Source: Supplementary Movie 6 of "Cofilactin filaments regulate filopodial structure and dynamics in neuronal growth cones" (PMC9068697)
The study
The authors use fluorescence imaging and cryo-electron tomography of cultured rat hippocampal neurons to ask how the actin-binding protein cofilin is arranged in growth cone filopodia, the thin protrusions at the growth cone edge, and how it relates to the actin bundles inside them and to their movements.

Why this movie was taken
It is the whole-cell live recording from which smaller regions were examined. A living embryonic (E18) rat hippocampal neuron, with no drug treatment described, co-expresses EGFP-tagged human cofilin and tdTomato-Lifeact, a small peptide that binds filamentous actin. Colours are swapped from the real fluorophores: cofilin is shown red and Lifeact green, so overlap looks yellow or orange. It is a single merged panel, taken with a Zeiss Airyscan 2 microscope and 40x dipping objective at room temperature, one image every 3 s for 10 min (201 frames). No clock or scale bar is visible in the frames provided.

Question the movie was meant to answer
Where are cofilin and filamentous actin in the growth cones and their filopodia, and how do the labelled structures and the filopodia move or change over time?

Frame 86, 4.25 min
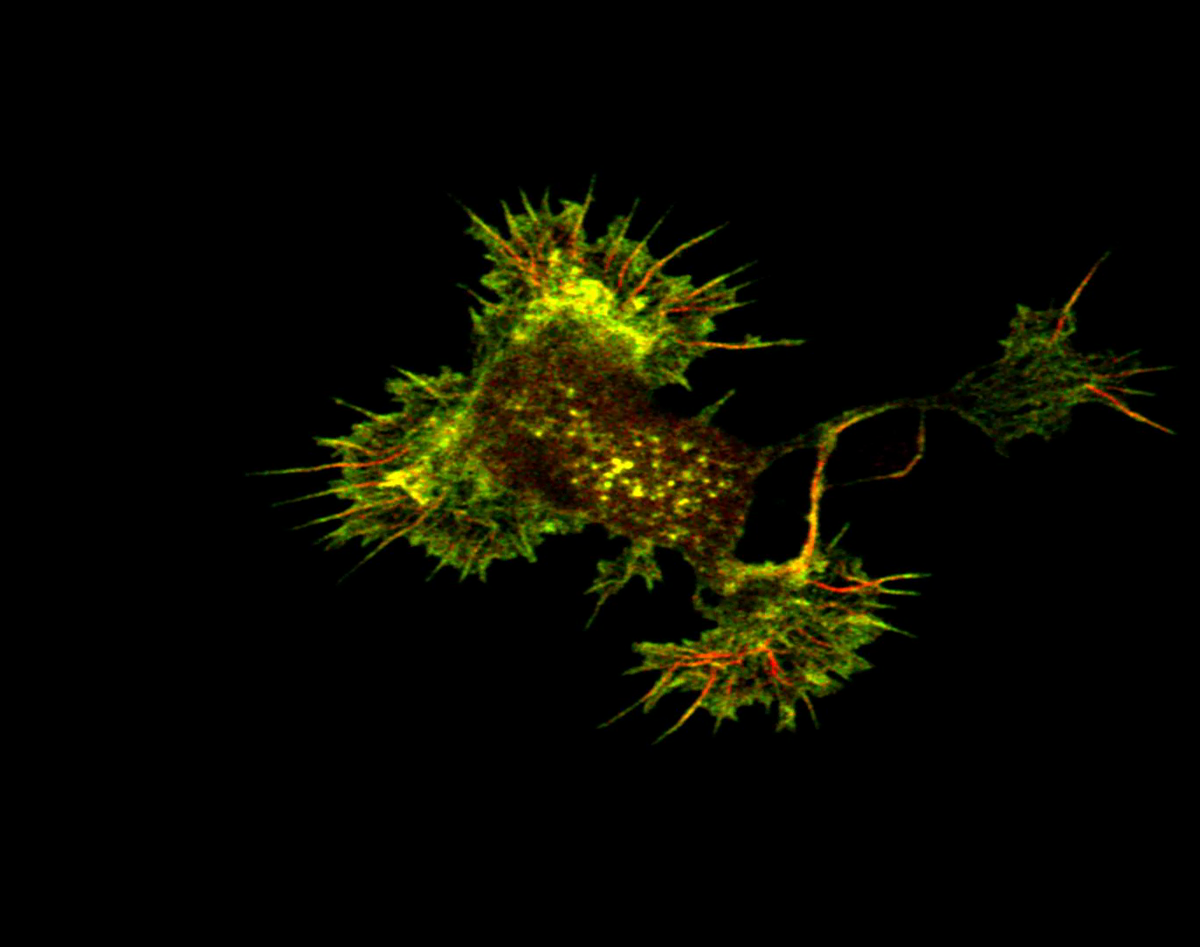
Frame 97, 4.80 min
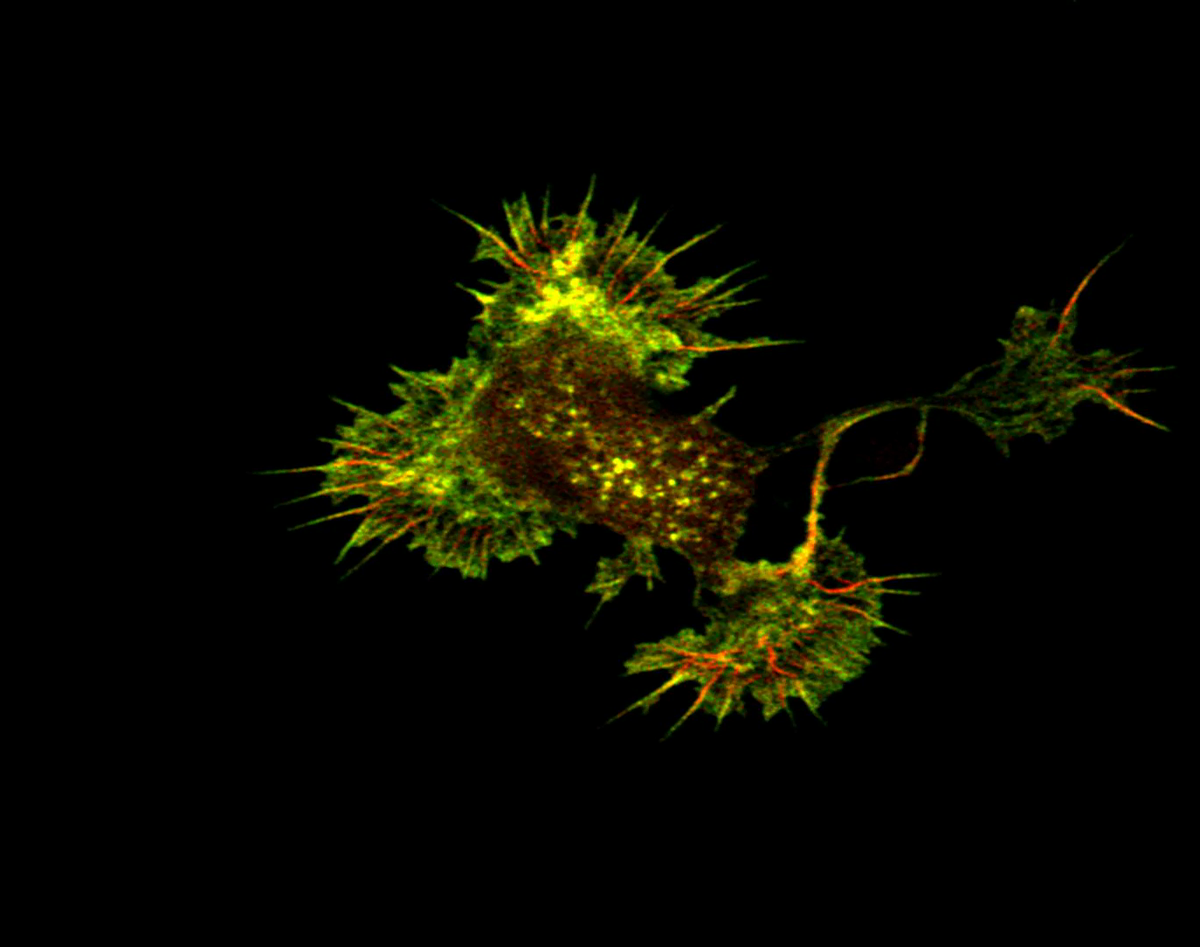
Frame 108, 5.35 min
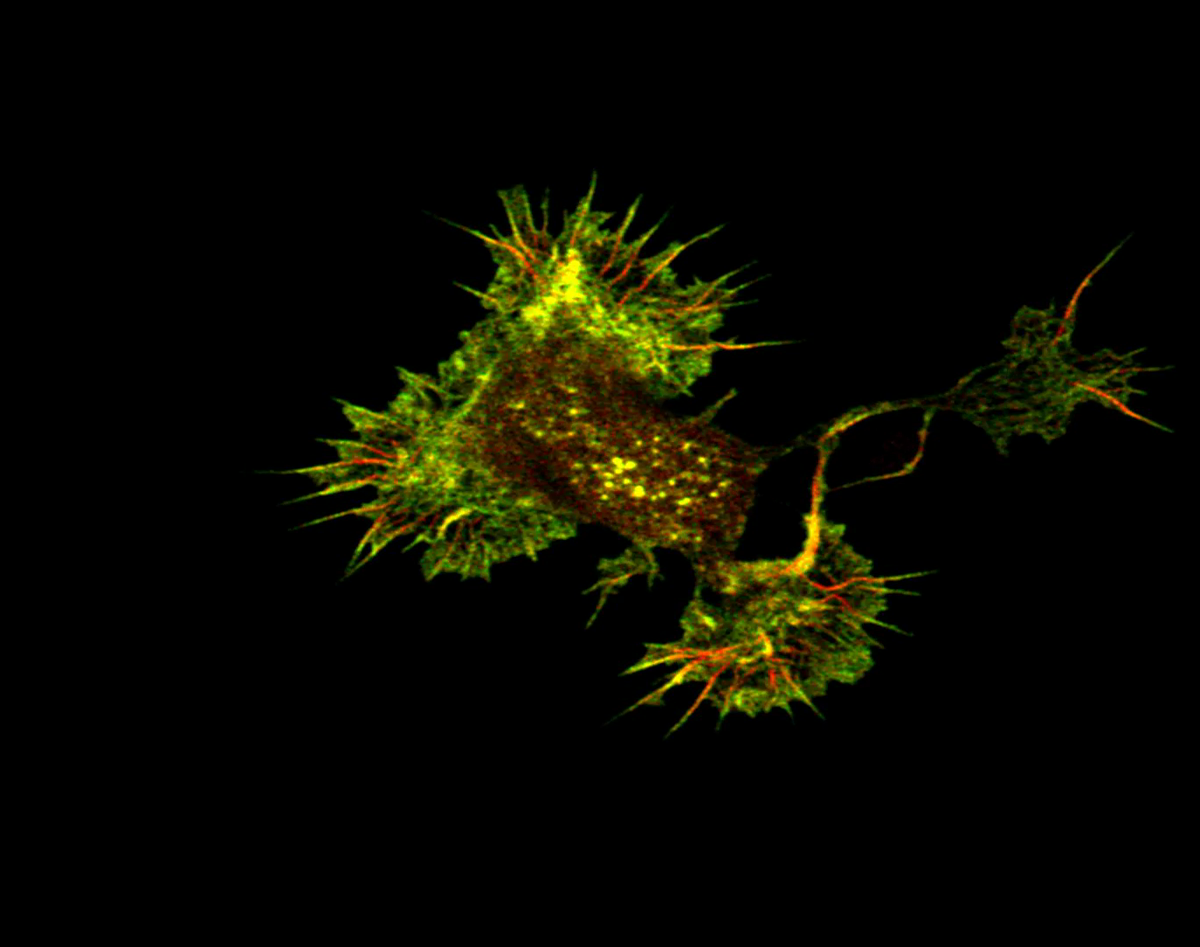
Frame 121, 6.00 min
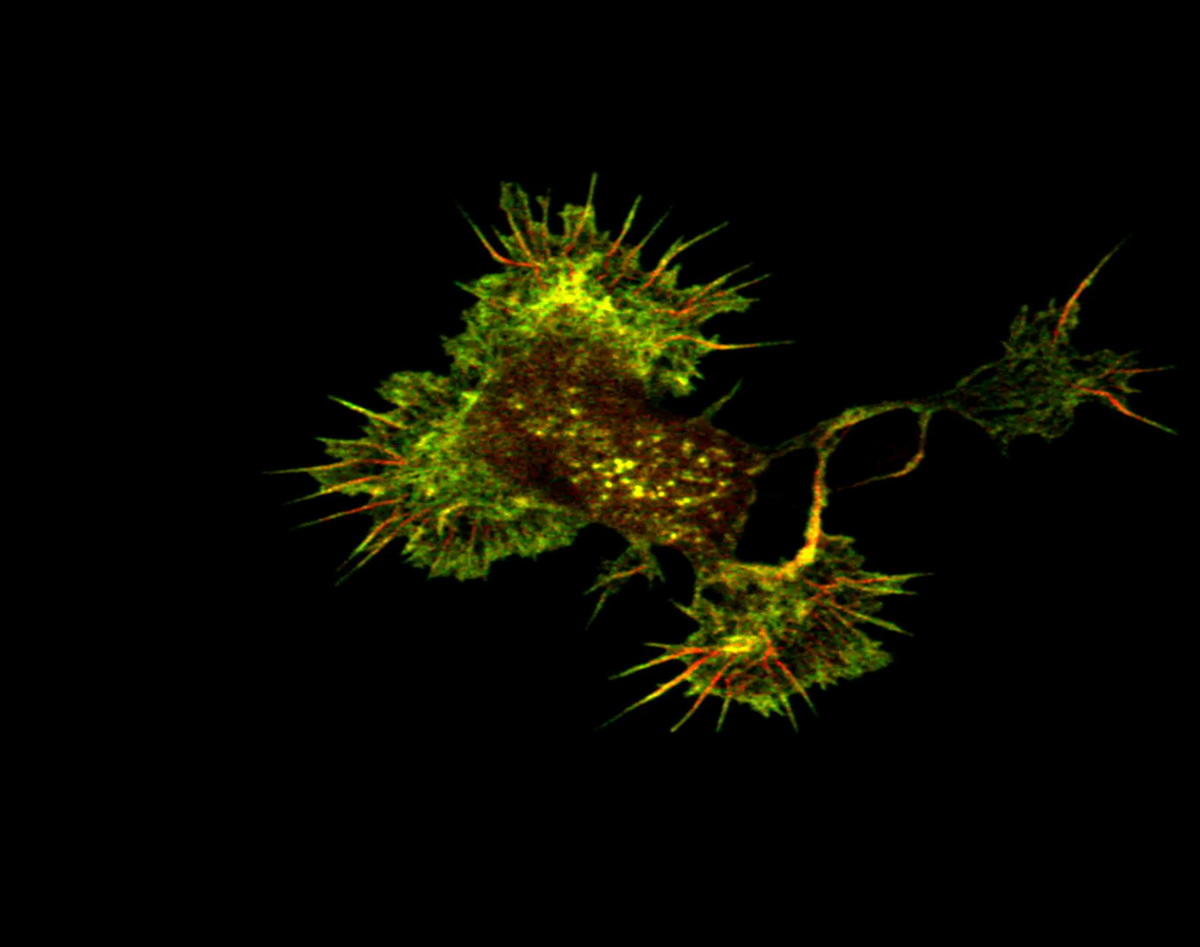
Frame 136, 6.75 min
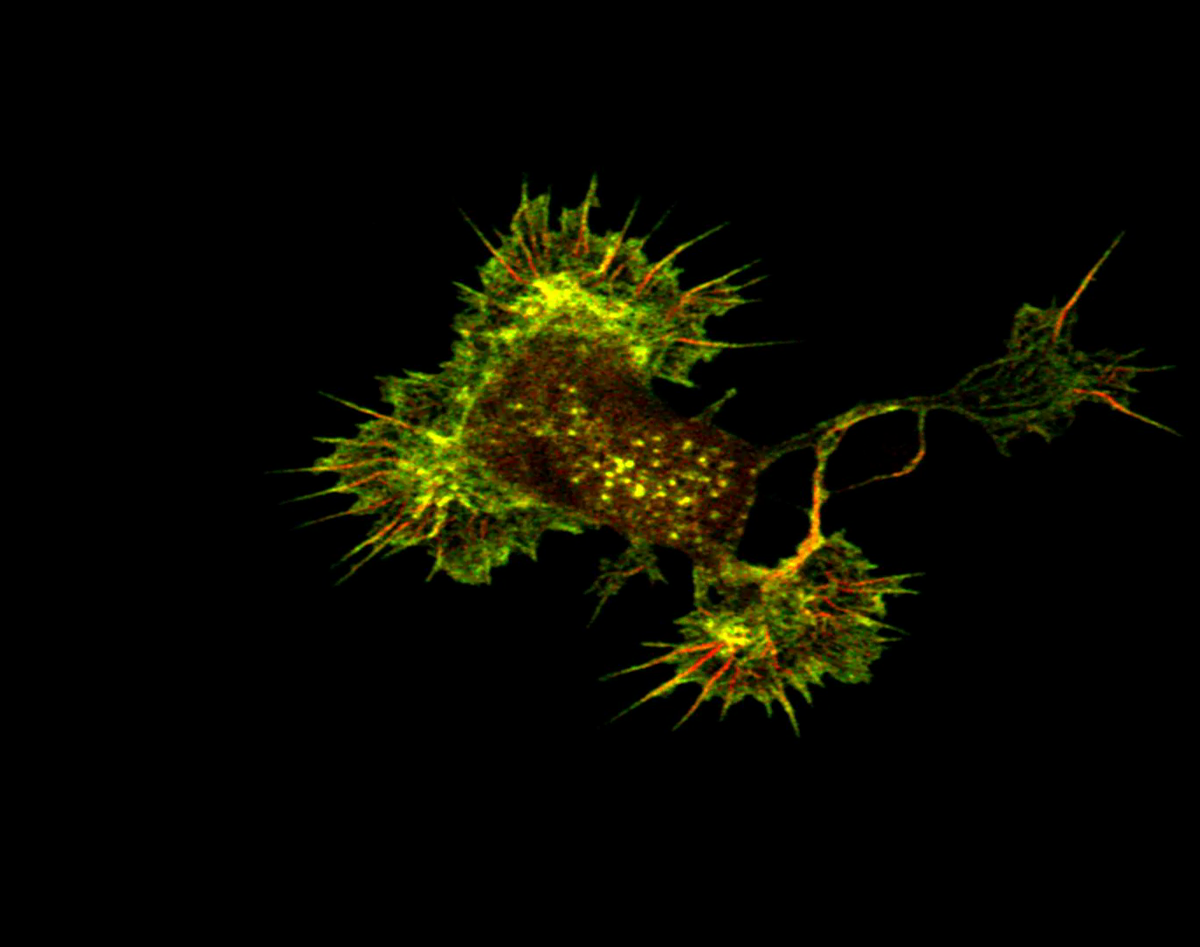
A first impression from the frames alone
A bend moves rootward along a continuous cofilin-rich bundle and the shaft then recovers. Seen: the bundle bows by about 5.1 min, is S-shaped by 5.4-6.0 min while the inner bend shifts toward the base, and runs nearly straight by 6.75 min without a visible break. Inference: rearward flow may carry the deformed material inward, or the point of lateral load may move along the shaft. This is the direct contrast to the side cone break, so the same decorated state permits both rupture and full recovery.

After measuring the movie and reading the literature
Filopodium bend moves inward to its root
In one nerve-cell filopodium, an S-shaped bend formed as the tip swung sideways, moved inward along the cofilin-rich base at roughly the speed of the local actin flow on average, and vanished where the base meets the bright centre, with no visible break.

The observation holds for one filopodium in one cell. It is straight until about frame 96, bows by about 5 min, is S-shaped from frame 111, becomes one broad curve by 125-131 and is straight by 137-139. No frames repeat and no break is visible, although overlap with a neighbouring root could hide one. The S forms as the tip swings from about 20 to 50-55 degrees.

The event is already published. Movie 8 is frames 108-138 of this movie. Fig. 6e marks the moving bend, calls it a wave and says the tip drags the base behind it. I found no bend or flow speeds in the parts read.

The proposed test was to compare bend speed with flow. The inner crest averages about 1.95 px/frame over frames 111-131, against 1.7-2.0 in one neighbouring bundle. The match is only of averages: both bends are faster early (2.4-2.5) and the inner one slower late (1.4). In the S phase the bundle pattern moves nearly with the bends, but later it passes the inner bend at 0.75-1.0 px/frame. The tip to outer bend distance stayed at 57-66 px during frames 113-122, which fits the shaft being pulled as a whole. Against tip drag alone, the inner bend keeps moving after the tip direction has settled. Flow is a probable contributor; the cause is untested.

'Recovers' is not established. The distance from inner crest to the bright zone falls from 51 px to zero by frame 135, with a plateau at 117-125, while the turning angle stays at 46-62 degrees from 115 to 131. The crest and bright zone therefore meet as the bend vanishes. But the bright edge also moves toward the crest, so exit and straightening cannot be separated; the outer bend also flattens late. The wider claim, that the same decorated state permits rupture and full recovery, is untested, since fascin, load and cofilin occupancy were not measured.

In Movies 7 and 9, from the same cell, bends also move rootward (2 of 2), but neither gives an independent speed match: Movie 7 is slower than its neighbour, and the Movie 9 line runs through the kink. Nearest other opened paper: PMC3281045, where Aplysia filopodia move rearward and their roots buckle. Left as new is a speed comparison for one event. Myosin II inhibition, or independent speckles in more cells, would decide it.

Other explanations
1. Tip drag (authors' account, Fig. 6e), or whole-shaft retraction. For: swing and S together; early bend faster than flow; detected tip and outer bend move inward together at 113-122. Against: tip direction is steady after about frame 119 while the inner bend still moves 1.4 px/frame to frame 131. As sole driver about 0.3.
2. Load point sliding along the shaft. For: the outer bend is near the veil edge; later slip is +0.75 to +1.0. Against: in the S phase the pattern between bends moves nearly with them. About 0.1.
3. Straightening of the same bent segment (the first reader's 'full recovery'). For: outer turning falls from 46 deg at frame 133 to 4 deg at 139; inner angle falls from 49 deg at 131 to 18 at 133 with 14 then 6 px of limb left. Against: the inner bend reaches the bright zone as it vanishes. About 0.3 for a substantial part.
4. Veil advance over a fixed bend, or drift. Against: the bend itself moves tens of pixels while the soma is nearly still by eye. About 0.02.
5. Break hidden by the neighbouring root or bright zone at frames 121-130. Not seen, not excluded. About 0.1.

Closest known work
Nearest: PMC9068697 (opened; source). Same event, same rootward wave; it gives tip drag as cause and no speeds in the parts read.
PMC3281045 (opened, passages; Aplysia): filopodia and veil move rearward by retrograde flow; filopodial roots bend and buckle in the transition zone, absent with blebbistatin. Differs: no cofilin label, no single bend followed in the passages read.
PMC8960877 (opened, passages): filopodia bend, coil and buckle through twist of the actin shaft; other cells and cause.
PMC2910478 (opened, passages): lateral filopodia move rearward and merge into arcs; no bend tracking found.
Oldenbourg, Katoh and Danuser 2000: seen only as a citation; unread lead.
Left as new: the speed comparison for one event, and the doubt about 'recovery'.

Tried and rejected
First registration of Movie 8 gave impossible correlations from flat background; redone with a variance floor. First trace over-smoothed the root; retraced. Flow in the straightened shaft at frames 134-146 gave inconsistent signs, from +1.0 to -1.7 px/frame, and neither supports nor refutes. Slip distal to the outer bend too weak to use (correlation 0.31 or less). The earlier claim that the inner bend was shown to exit at the root is withdrawn: the bright-zone edge, set by a threshold, also moved toward the crest, and I did not separate the two.

